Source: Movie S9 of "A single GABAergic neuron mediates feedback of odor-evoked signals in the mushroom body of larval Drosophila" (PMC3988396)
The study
The authors study inhibitory (GABA-releasing) innervation of the mushroom body, a brain centre needed for smell memory, in Drosophila larvae. They use anatomical labelling and live calcium imaging of a neuron they call the larval APL, which has processes in the calyx (the mushroom body input region) and in the lobes (its output region).

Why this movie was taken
It records the larval APL terminals in one calyx of a wandering third-instar larva given a puff of pentyl acetate. A companion movie shows the same calyx, in a slightly different plane, with ethyl acetate. NP0732-GAL4 drives the calcium sensor GCaMP3 (brighter when calcium rises); MB247-LexA drives LexAop-GAL80 to keep the sensor out of Kenyon cells, the mushroom body's own neurons. Single greyscale panel, spinning disc confocal, 40x objective. The general protocol is 2 s rest, 2 s odour, 2 s recovery; the movie has 35 frames, with no printed clock, odour mark or scale bar, so its exact timing is unsure.

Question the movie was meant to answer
Does calcium in these terminals change during the recording, and if so, when and where in the calyx?

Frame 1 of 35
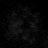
The larval APL is a large GABA-releasing neuron, and here its terminals are at rest or nearly so: GCaMP3 gives only a faint, patchy glow, outlining a broken rim of calyx neuropil around a darker middle. In the calyx, projection neurons from the antennal lobe deliver odour information through cholinergic boutons, grouped into glomeruli where Kenyon cell dendrites receive them. In larval connectome work, Kenyon cells contact APL in both calyx and lobes, but APL contacts Kenyon cells only in the calyx (PMC5856778). These terminals are therefore where the larval APL can return inhibition, unlike in adults, where its inputs and outputs mix everywhere. GAL80 keeps the sensor out of Kenyon cells, so a rise in signal should mainly report calcium in APL terminals, though any other NP0732 processes in the plane could contribute.

The pentyl acetate puff asks whether odour drive reaches these terminals, and whether calcium rises throughout the calyx or only near certain glomeruli. A few spots are slightly brighter, perhaps denser clusters of terminals, but they are close to the noise. The dark middle may be calyx core with few APL terminals, or processes too dim to detect. GCaMP3 is dim at low calcium, so this frame is a baseline reference, not proof of silence.

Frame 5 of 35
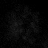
The APL terminals remain at their resting calcium level: through frame 5 the GCaMP3 signal shows no rise anywhere in the calyx, only flicker and perhaps a slight overall dimming, which bleaching could explain as well as a small fall in calcium. If the 35 frames span the roughly 6 s protocol, this stretch belongs to the rest period before the puff, so odour-driven input has probably not yet reached the mushroom body.

The steadiness does sharpen the anatomy. The broken rim and dark middle keep their layout, and one small cluster at the calyx edge stays slightly brighter in every frame, so it is more likely a real concentration of sensor-bearing terminals than the noise I allowed for earlier. Since it does not flare, it probably reflects denser processes or more sensor rather than local activity. Low-level spontaneous release could still go undetected with this dim sensor.

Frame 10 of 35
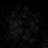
The APL terminals are still at rest: from frame 5 to frame 10, GCaMP3 shows no sustained rise anywhere in the calyx. Single spots brighten for a frame and fade, as near the dark middle in frame 8, but this is no more than the flicker between neighbouring frames, so I would not call it local calcium signalling. If the movie spans the 6 s protocol evenly, frame 10 falls at about 1.7 s, just before the expected puff, though that timing is unsure.

The slight dimming I suspected earlier has not grown into a clear trend, which argues against strong bleaching or a steady fall in calcium. The cluster at the calyx edge persists but now stands out less from its neighbours, so its extra sensor or terminal density is probably modest. The flat baseline should make any later rise easier to attribute to new input, although weak, ongoing GABA release could still be hidden.

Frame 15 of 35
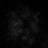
The APL terminals are starting to gain calcium. From frame 10 to frame 14 GCaMP3 stays at its resting level, varying by only 1 or 2%, then in frame 15 the calyx brightens by about 30%. The broad terminal field, the opposite rim, the outer clusters and the small cluster at the calyx edge all lift together, well beyond their earlier flicker. Neighbouring frames appear to be averaged together over about three, so this may reflect a stronger rise at one instant, and the true onset could differ by about a frame.

Unlike the earlier isolated spots, this lift is shared across separate clusters; any change in the dark middle is within its own noise. That suggests excitation reaching much of the neuron's calyx arbor rather than one glomerulus. On an even 6 s timeline, frame 15 falls about half a second after the expected puff onset, which would suit odour drive arriving through Kenyon cells, in the calyx, the lobes or both. The movie cannot separate these routes, and a calcium rise would not by itself show GABA release.

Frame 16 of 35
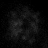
Calcium is rising steeply across the APL's calyx terminals: by frame 16 GCaMP3 stands almost 1.9 times its resting brightness, too large and too consistent between regions to be flicker. It brightens most in the broad terminal field on one side of the dark middle, but it also rises in the opposite rim and in fainter stretches between clusters, so the broken outline begins to join up. The clusters keep their positions, which makes a focus shift an unlikely cause.

This breadth suggests that depolarisation is spreading through much of the arbor, opening voltage-gated calcium channels, or that many synapses are driving it at once. The uneven brightness could reflect terminal density as much as local input. The dark middle stays by far the dimmest part, although it too has gained some signal, perhaps as out-of-focus light from the bright rim. Averaging across frames and the sensor's own delay both soften the climb, so calcium itself may have risen faster.

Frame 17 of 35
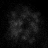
The APL's calyx terminals are still gaining calcium and GCaMP3 is now about 2.5 times its resting brightness. Terminals on both sides of the dark middle and in the small cluster at the calyx edge climb together, on nearly the same time course, with no visible wave from one side to the other, although a fast spread could finish between frames.

A single odour usually excites only some projection neurons, so such a broad rise probably means the APL pools input from many Kenyon cells. Larval wiring fits this, since APL's inhibition is described as distributive rather than returned to the same Kenyon cells that drive it (PMC5856778). In adult APL, locally evoked activity fades with distance, while exciting Kenyon cells in the calyx engages APL in both calyx and lobe (PMC7541083), so pooled input is a more natural guess than passive spread alone. Whether the larval neuron spikes cannot be judged here.

The dark middle brightens in step with its surroundings, to roughly three times its own faint resting level, yet remains the dimmest part. Bright terminals on either side would spill about this much blurred light into it, so the rise, and the faint spots along its margin, need not mean that APL processes lie there.

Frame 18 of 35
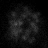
Calcium in the APL terminals is still climbing, but more slowly: from frame 17 to frame 18 GCaMP3 gains about 11%, roughly half the step of the frame before, and reaches about 2.8 times its resting brightness. The gain is shared by the broad terminal field, the opposite rim, the outer clusters and the small cluster at the calyx edge. Calcium entry may be coming into balance with pumping and buffering, although one smaller step cannot establish a plateau.

Both sides of the calyx stay elevated together, which still favours shared drive over activity confined to one glomerulus. The proportional gain is not quite uniform: the upper opposite rim has risen most relative to rest, while the outlying cluster beyond the calyx edge has about doubled, less than parts of the rim that rested at the same brightness. Local differences in input could underlie this, as could a different share of unresponsive background. On an even 6 s timeline this is about 3 s, midway through the expected puff, so input may well be continuing.

The dark middle rises slightly with the rest. Its marginal spots stand out little from their surroundings, so they remain weak evidence for sparse processes there.

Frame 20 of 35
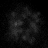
Calcium in the APL terminals is now falling: GCaMP3 dims by about 4% in frame 19 and a further 12% in frame 20, in the broad terminal field, the opposite rim and the stretches between clusters alike. About three quarters of the rise remains. Frame 18 therefore marks the peak rather than the start of a plateau, although the outlying cluster beyond the calyx edge holds its peak for one more frame. The terminals stay in place, and the long flat baseline makes sudden bleaching unlikely.

Pumps and buffers are probably now removing calcium faster than it enters. On an even 6 s timeline this is about 3.3 s, before the expected end of the puff, so excitation may be weakening through receptor adaptation, inhibition in the antennal lobe, or APL's own feedback onto Kenyon cells. A shorter effective puff, or a slower frame rate than assumed, would look the same. Both sides decline together, as they rose, again suggesting shared drive. The dark middle and its marginal spots fade in parallel, as light spilling from the rim would.

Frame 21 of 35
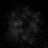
The APL terminals are losing calcium quickly: from frame 20 to frame 21 GCaMP3 drops by about 14%, a step at least as large as the one before and shared by the bright clusters beside the dark middle, the opposite rim, the cluster at the calyx edge and the fainter stretches. A little over half of the rise remains, with clusters staying in place.

The signal slopes down rather than switching off. GCaMP3 releases calcium over a few hundred milliseconds, so part of this fading may be the sensor catching up with calcium that has already fallen further. Clearance by pumps with some odour drive remaining would look much the same. No cluster holds its signal while the others fade, so I see no sign of a terminal group with its own prolonged input. Whether the arbor returns fully to its resting level is still open.

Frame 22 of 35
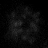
The APL terminals go on losing calcium at nearly the same pace: GCaMP3 dims by another 15% in frame 22, in the bright clusters beside the dark middle, the opposite rim and the cluster at the calyx edge together. About 40% of the rise is left. This is the fourth falling frame, each step far larger than the resting flicker, so the decline is secure.

The fall has lasted about as many frames as the rise, so the response looks like a brief transient rather than calcium held up steadily by the odour. The signal has spent about five and a half frames above half its peak, a little under a second on an even 6 s timeline. On that timeline this is about 3.6 s, still before the expected end of the puff, which would favour fading drive, but the true odour timing is unknown. The brightest cluster's larger loss does not mean faster clearance there, because in proportion to its own peak it falls no faster than the rest.

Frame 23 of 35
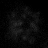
Calcium in the APL terminals is still falling, but the fall is beginning to slow: from frame 22 to frame 23 GCaMP3 dims by about 13% across the whole calyx, including all of the opposite rim and the small cluster at the calyx edge, and about a quarter of the rise is left. The brightest cluster still leads its neighbours, but by less. That fits a response fading towards a common low level, with the largest signals having the most left to lose.

Pumps and buffers are probably clearing the remaining calcium, and slow release from GCaMP3 would stretch the tail. No stretch holds on to its calcium while the others lose it. On an even 6 s timeline this is about 3.8 s, near the expected end of the puff, so no separate response to odour removal can be judged yet.

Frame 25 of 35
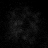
The APL terminals' calcium decline is levelling off, but short of the earlier rest. GCaMP3 falls by about 8% from frame 23 to frame 24 and only a few per cent more by frame 25, leaving the outline patchy again as it was before the rise. Most of the calyx is still roughly 30% brighter than before the rise, with nearly a fifth of the peak increase remaining in the broad terminal field, the opposite rim and the small cluster at the calyx edge. The outlying cluster has come closer to its old level.

The decline is gentle, as expected when pumps clear the last of the calcium and GCaMP3 slowly releases what it holds, although weak continuing input or a small change of focal plane could also hold the signal up. On an even 6 s timeline this is about 4.1 s, just after the expected end of the puff, and the terminals show no second rise so far. A slow or weak response to odour removal could still come later.

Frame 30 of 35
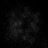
The APL terminals do not return to their resting calcium: GCaMP3 reaches its lowest point at frame 27, still about 23% above the level before the odour-period rise, and then lifts slightly to about 38% above it by frame 30. Calcium entry and removal are probably close to balance with most of the sensor's slow tail over, but a little input or residual calcium may remain.

The lift in frames 28 to 30 is several times the flicker of the resting period and shared by both sides of the calyx: the two neighbouring clusters beside the dark middle, the broad terminal field, the opposite rim and the cluster at the calyx edge. Some fainter stretches between clusters do not join in, unlike in the odour-period rise. The clusters keep their positions, but a slow focus change could still lift several regions together, so weak renewed activity is possible rather than shown.

On an even 6 s timeline this is about 5 s, roughly a second after the expected puff end. A weak odour-off response could look like this, but one small lift is not enough to claim it.

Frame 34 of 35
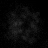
The APL terminals are gaining signal again, weakly but broadly. GCaMP3 dips slightly through frame 32, to about 30% above its level before the odour-period rise, then climbs in frames 33 and 34 to nearly 50% above it. The two neighbouring clusters beside the dark middle, the wider terminal field, the opposite rim and the clusters at the calyx edge all take part. The dark middle changes little.

This slow climb is far smaller than the odour-period transient, which reached about 2.8 times rest by frame 18 and had largely faded by frame 25. It may be renewed low-level excitation, for instance spontaneous Kenyon cell activity or a weak, late effect of odour removal. Brighter illumination is unlikely, because a faint structure outside the calyx dims meanwhile. That dimming does hint at a slow change in focal plane, which could also brighten the terminals.

On an even 6 s timeline this is about 5.8 s. With one puff and no odour mark, linking even the main transient to pentyl acetate rests on presumed timing, and GABA release was not measured.

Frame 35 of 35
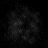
The APL terminals end the recording above rest and still brightening: from frame 34 to frame 35 GCaMP3 gains a few per cent more, the third rise in a row, and finishes about 50% above its level before the odour-period rise, with nearly a third of the peak increase regained. The second of the two neighbouring clusters beside the dark middle brightens most, while the first barely changes, and the opposite rim and the cluster at the calyx edge gain a little. The small spot just below them sharpens without gaining overall, so it is not evidence of a local calcium event.

The terminals may therefore be left with modestly raised calcium. If calcium controls their GABA release, some extra inhibition could outlast the main transient, but slow focus drift remains an alternative, and the movie stops before the climb levels off or reverses. The shared rise and fall shows that separate parts of the arbor can be engaged together. It cannot show whether another odour would engage them in the same pattern; that needs the ethyl acetate recording, ideally in a matched plane, and repeated puffs.

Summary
The larval APL is a GABA-releasing neuron that Kenyon cells contact in both calyx and lobes, while it contacts them only in the calyx (PMC5856778), so these terminals are where it can return inhibition. GCaMP3 reports their calcium. Through frame 14 the terminals stayed near rest, apart from slight early dimming. Calcium began to rise in frame 15, when brightness was up about 30% across the calyx, and peaked in frame 18 at about 2.8 times rest. Terminals on both sides of the dark middle rose and fell together, within about a quarter of a frame at half-height, as expected if APL pools input from many Kenyon cells. The signal fell from frame 19, passed half its peak increase near frame 21, and bottomed out at frame 27, still about 23% above rest. It then lifted weakly at frames 28 to 30 and again from 33, ending about 50% above rest. On an even 6 s timeline, the rise starts near 2.5 s and peaks near 3 s, but these times are assumed.

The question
Yes, calcium changes: APL terminals show one large, brief rise, starting in frame 15, peaking at 18 and mostly gone by 25. Frames 1 to 14 supply the baseline. Frames 25 to 35 do not return to it, and a weak, broad late climb of uncertain cause is still under way at the end. The main rise covers the large terminal field, the opposite rim and fainter stretches between clusters. It is roughly in proportion to resting brightness, but not exactly: the upper opposite rim rises most and an outlying cluster least. The core brightens in step but stays dimmest, and blur from the rim could explain that. There is no odour mark and only one puff. The companion ethyl acetate recordings begin their rises at almost the same frame (14 to 15), which supports a response locked to the odour protocol, though without a no-odour control. Frames appear averaged over about three neighbours, so onset is uncertain by about a frame, and clipped background makes the ratios approximate.

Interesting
1. The pentyl acetate signal may fall before the odour ends. It stays above half-height for about five and a half frames, while ethyl acetate in the same calyx peaks near frame 20 and lasts longer. If both puffs had the same timing, the early fall is not simply the odour stopping; adaptation, antennal lobe inhibition or APL's feedback could cause it, and the odour, dose or plane could differ. Confidence is low: at 5 frames per second, a rate the same group used later (PMC10225628), much of the fall would come after 4 s. Timed puffs of several lengths, with projection neuron imaging and blocked GABA receptors, would test it.

2. The calyx core remains dimmest even at the peak, though its signal rises about threefold. In other work, larval calyx glomeruli surround a core (PMC10225628), so APL terminals may be concentrated among glomeruli in this plane. Confidence is high that the core is dim, moderate about the cause. A membrane marker in APL with glomerular labels, imaged in depth, would test it.

3. The terminals stay above their earlier rest after the transient and brighten again at the end. Residual calcium, spontaneous drive or a late odour-off effect are possible; slow focus drift is a real alternative, because a structure outside the calyx fades meanwhile. Confidence is high that the signal rises, low about the cause. The ethyl acetate recording instead falls below its baseline, with only a small upturn in its last frames. Longer recordings with a calcium-insensitive reference and no-odour controls would separate these.

